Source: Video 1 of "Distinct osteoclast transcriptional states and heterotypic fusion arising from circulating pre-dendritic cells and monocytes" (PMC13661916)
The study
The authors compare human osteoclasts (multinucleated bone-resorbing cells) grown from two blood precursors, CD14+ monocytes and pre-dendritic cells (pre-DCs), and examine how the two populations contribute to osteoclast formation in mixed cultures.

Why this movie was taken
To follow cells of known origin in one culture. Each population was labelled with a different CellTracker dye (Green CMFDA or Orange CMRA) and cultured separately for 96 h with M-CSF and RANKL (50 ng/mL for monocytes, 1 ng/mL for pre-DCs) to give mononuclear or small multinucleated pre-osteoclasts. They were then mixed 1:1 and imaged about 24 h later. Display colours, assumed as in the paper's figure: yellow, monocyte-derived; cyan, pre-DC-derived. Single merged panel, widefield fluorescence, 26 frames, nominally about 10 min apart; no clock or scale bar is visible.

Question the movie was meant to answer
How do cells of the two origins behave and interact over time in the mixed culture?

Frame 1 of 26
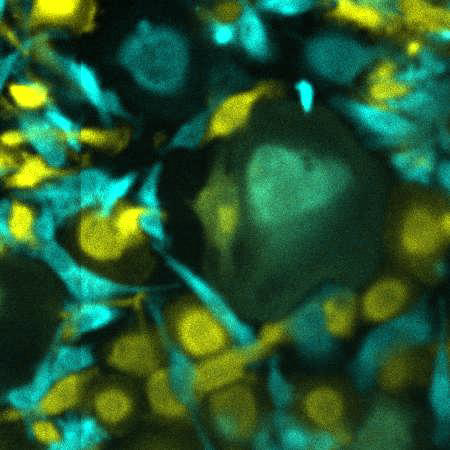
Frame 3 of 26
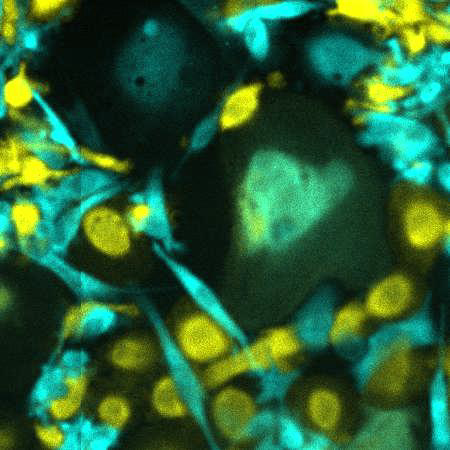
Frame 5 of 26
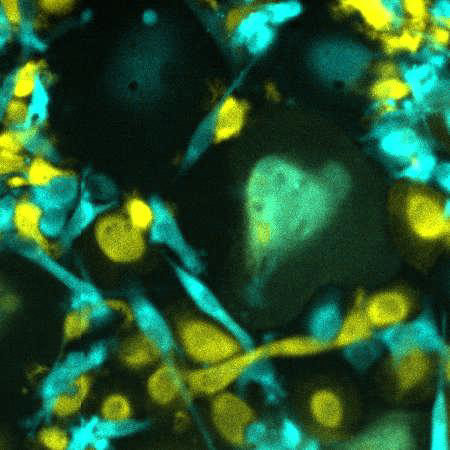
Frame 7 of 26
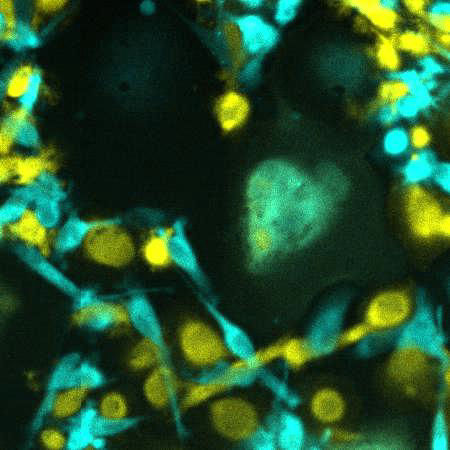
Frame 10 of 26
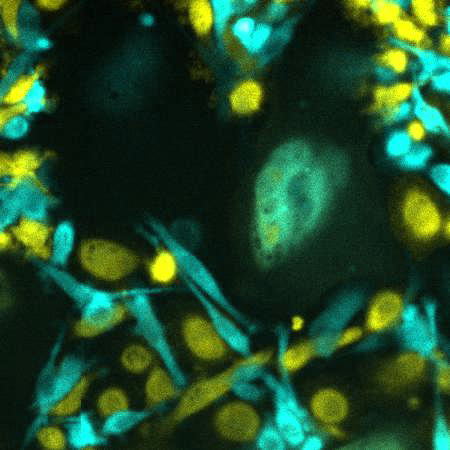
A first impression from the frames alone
A nearly invisible spreading cell appears to sweep its neighbours into a rounded rim. Seen: in frames 1-3, processes from cells of both origins cross or project into the area below this cell. By frames 7-10 the area is empty and rounded, with neighbours crowded along its edge. One faint pre-DC-derived body moves from the left cluster round the lower rim over frames 2-10. The central body of the large cell fades as the clearing grows. Inference: the cell may flatten into a thin lamella, too dilute to see, that pushes or repels neighbours and sorts them along its border. If so, a spreading osteoclast would control which precursors can reach it. Neighbours may instead have retracted on their own into empty substrate.

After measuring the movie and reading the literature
Neighbours clear from beside one large osteoclast
In a mixed human cell culture, the area beside one large bone-eating cell emptied over about eight frames and that cell's body later moved into it, but whether it pushed the neighbours, repelled them, or they left by themselves cannot be told from this movie.

The test that would settle the mechanism cannot be run here. It needs the border of the thin sheet, to see whether it reaches neighbours before they withdraw. No border is resolved, and the brightfield images mentioned in Methods are not in the movie.

What is seen is one clearing beside one osteoclast. In frame 2 labelled cells and processes cover half of the lower area; by frame 10 they cover about 1%. They end along a rounded rim. Drift, focus and bleaching do not explain this.

The clearing seems to have two phases. Early, processes withdraw while cells behind them mostly stay: in frames 2-5 only 1 of 9 tracked points 30-80 px from the edge moved outward. Later the cells themselves shift: 6 of 6 in frames 4-8 and 6 of 7 in frames 5-9. Within 80 px overall the counts are 6 of 17, 8 of 14, 8 of 12 and 12 of 18, falling to 2 of 18 in frames 10-14. Far points move outward less often, but not rarely (6 of 15 in frames 5-9). This pattern fits contact retraction followed by crowding or crawling as well as pushing. My earlier use of flow decaying with distance as support for pushing is withdrawn.

The best sign that the space belongs to this osteoclast is that its body later travels through it (frames 13-26) while labelled cells occupy the area behind. Against a simple reading, re-entry begins at frame 8, before the body moves, and one monocyte-derived cell moves into the dark area and stays there. I put 65% on an advancing territory and 35% on a substantial push.

The fading cell body is real but not a simple dilution: bright-core signal falls about ninefold, area grows 1.4-fold, and the total falls by almost half before partly recovering. Focus, dye leaving the field, or joining with a dim neighbour remain open. Sorting by origin and control of fusion access are not shown.

The source text uses live imaging for heterotypic fusion and does not discuss displacement. No figure or supplement could be opened, despite four requests. The nearest paper I opened, PMC5482063, reports mouse osteoclasts pushing osteoblasts away on contact. What remains new is only that the neighbours here are human osteoclast precursors, seen once. I therefore call it a new case of a known kind, of modest interest.

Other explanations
1. Contact-induced retraction or repulsion, no push: about 35% as main mechanism. For: processes withdraw first and cells behind them do not move in frames 2-5 (1 of 9); osteoclasts repel osteoblasts (PMC5482063). Against: contact itself is not seen.
2. Neighbours withdraw on their own and the osteoclast occupies free space later: about 25%. For: same early withdrawal; order of edge and withdrawal untestable. Against: both cell types retreat together along one arc, then stop.
3. Fusion or joining with the dim lens-shaped region beside the giant enlarges the territory: about 15%, may coexist. For: the cells between leave at frames 6-7 and no boundary is visible after. Against: red in the cell's body does not rise (8.0 to 6.8-7.4), so no sign of fusion with the yellow-containing giant. A third pre-DC-derived osteoclast does show a red jump, 8.3 to 15.7 at frame 6 (1 of 1), consistent with fusion.
4. Artefact: under 5% for the clearing, since unaffected cells remain bright alongside; focus may contribute to the fade, though the giant stays at 118-129 over frames 2-8.

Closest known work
Nearest opened: PMC5482063 (passages): mouse osteoclasts 'pushed' overlaid osteoblasts away on contact, leaving gaps; attributed to Sema4D-Plexin-B1 contact inhibition. Same: cells are displaced from around an osteoclast. Differs: osteoblasts, mouse, contact visible in phase contrast. What is left as new: the neighbours are osteoclast precursors of two human origins, seen once, without a mechanism. It cites Ferrier 1994 (displacement of osteoblast-like cells by osteoclasts) and Perez-Amodio 2004 ((pre-)osteoclasts induce retraction of osteoblasts), both seen as references only.
PMC3230604 (passages opened): sealing-zone rings expand 1-3 um/min; no neighbour displacement in passages returned.
PMC4048669 (passages opened): large osteoclasts are flat and widespread; about fusion partners.
PMC6221100 (searched, no matching passage): human osteoclast fusion time-lapse.
PMC5775424 (abstract only): osteoclasts and osteoblasts hold discrete territories in vivo.
PMC5847236, PMC12110144 (abstracts only): spheroids push mesothelial cells aside.

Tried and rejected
Lamella edge by contrast stretch and blue patches: none found, gradient confounds; the giant's own lamella was visible as a positive case. Dye budget: does not balance. Distance-decay of flow as proof of pushing: withdrawn, because pixels beside an expanding edge are selected for outward motion and the tracked points in frames 2-5 do not show it. A check mask merges with the giant from about frame 6; replaced by a check. Rim yellow cell moves about 30 px down over frames 2-10 but its segmentation merges with a neighbour in frames 2-5 and aspect ratio does not change consistently: flattening not claimed. Sorting by origin: no evidence; outward counts in frames 5-9 within 80 px were 7 of 9 yellow and 5 of 9 cyan.

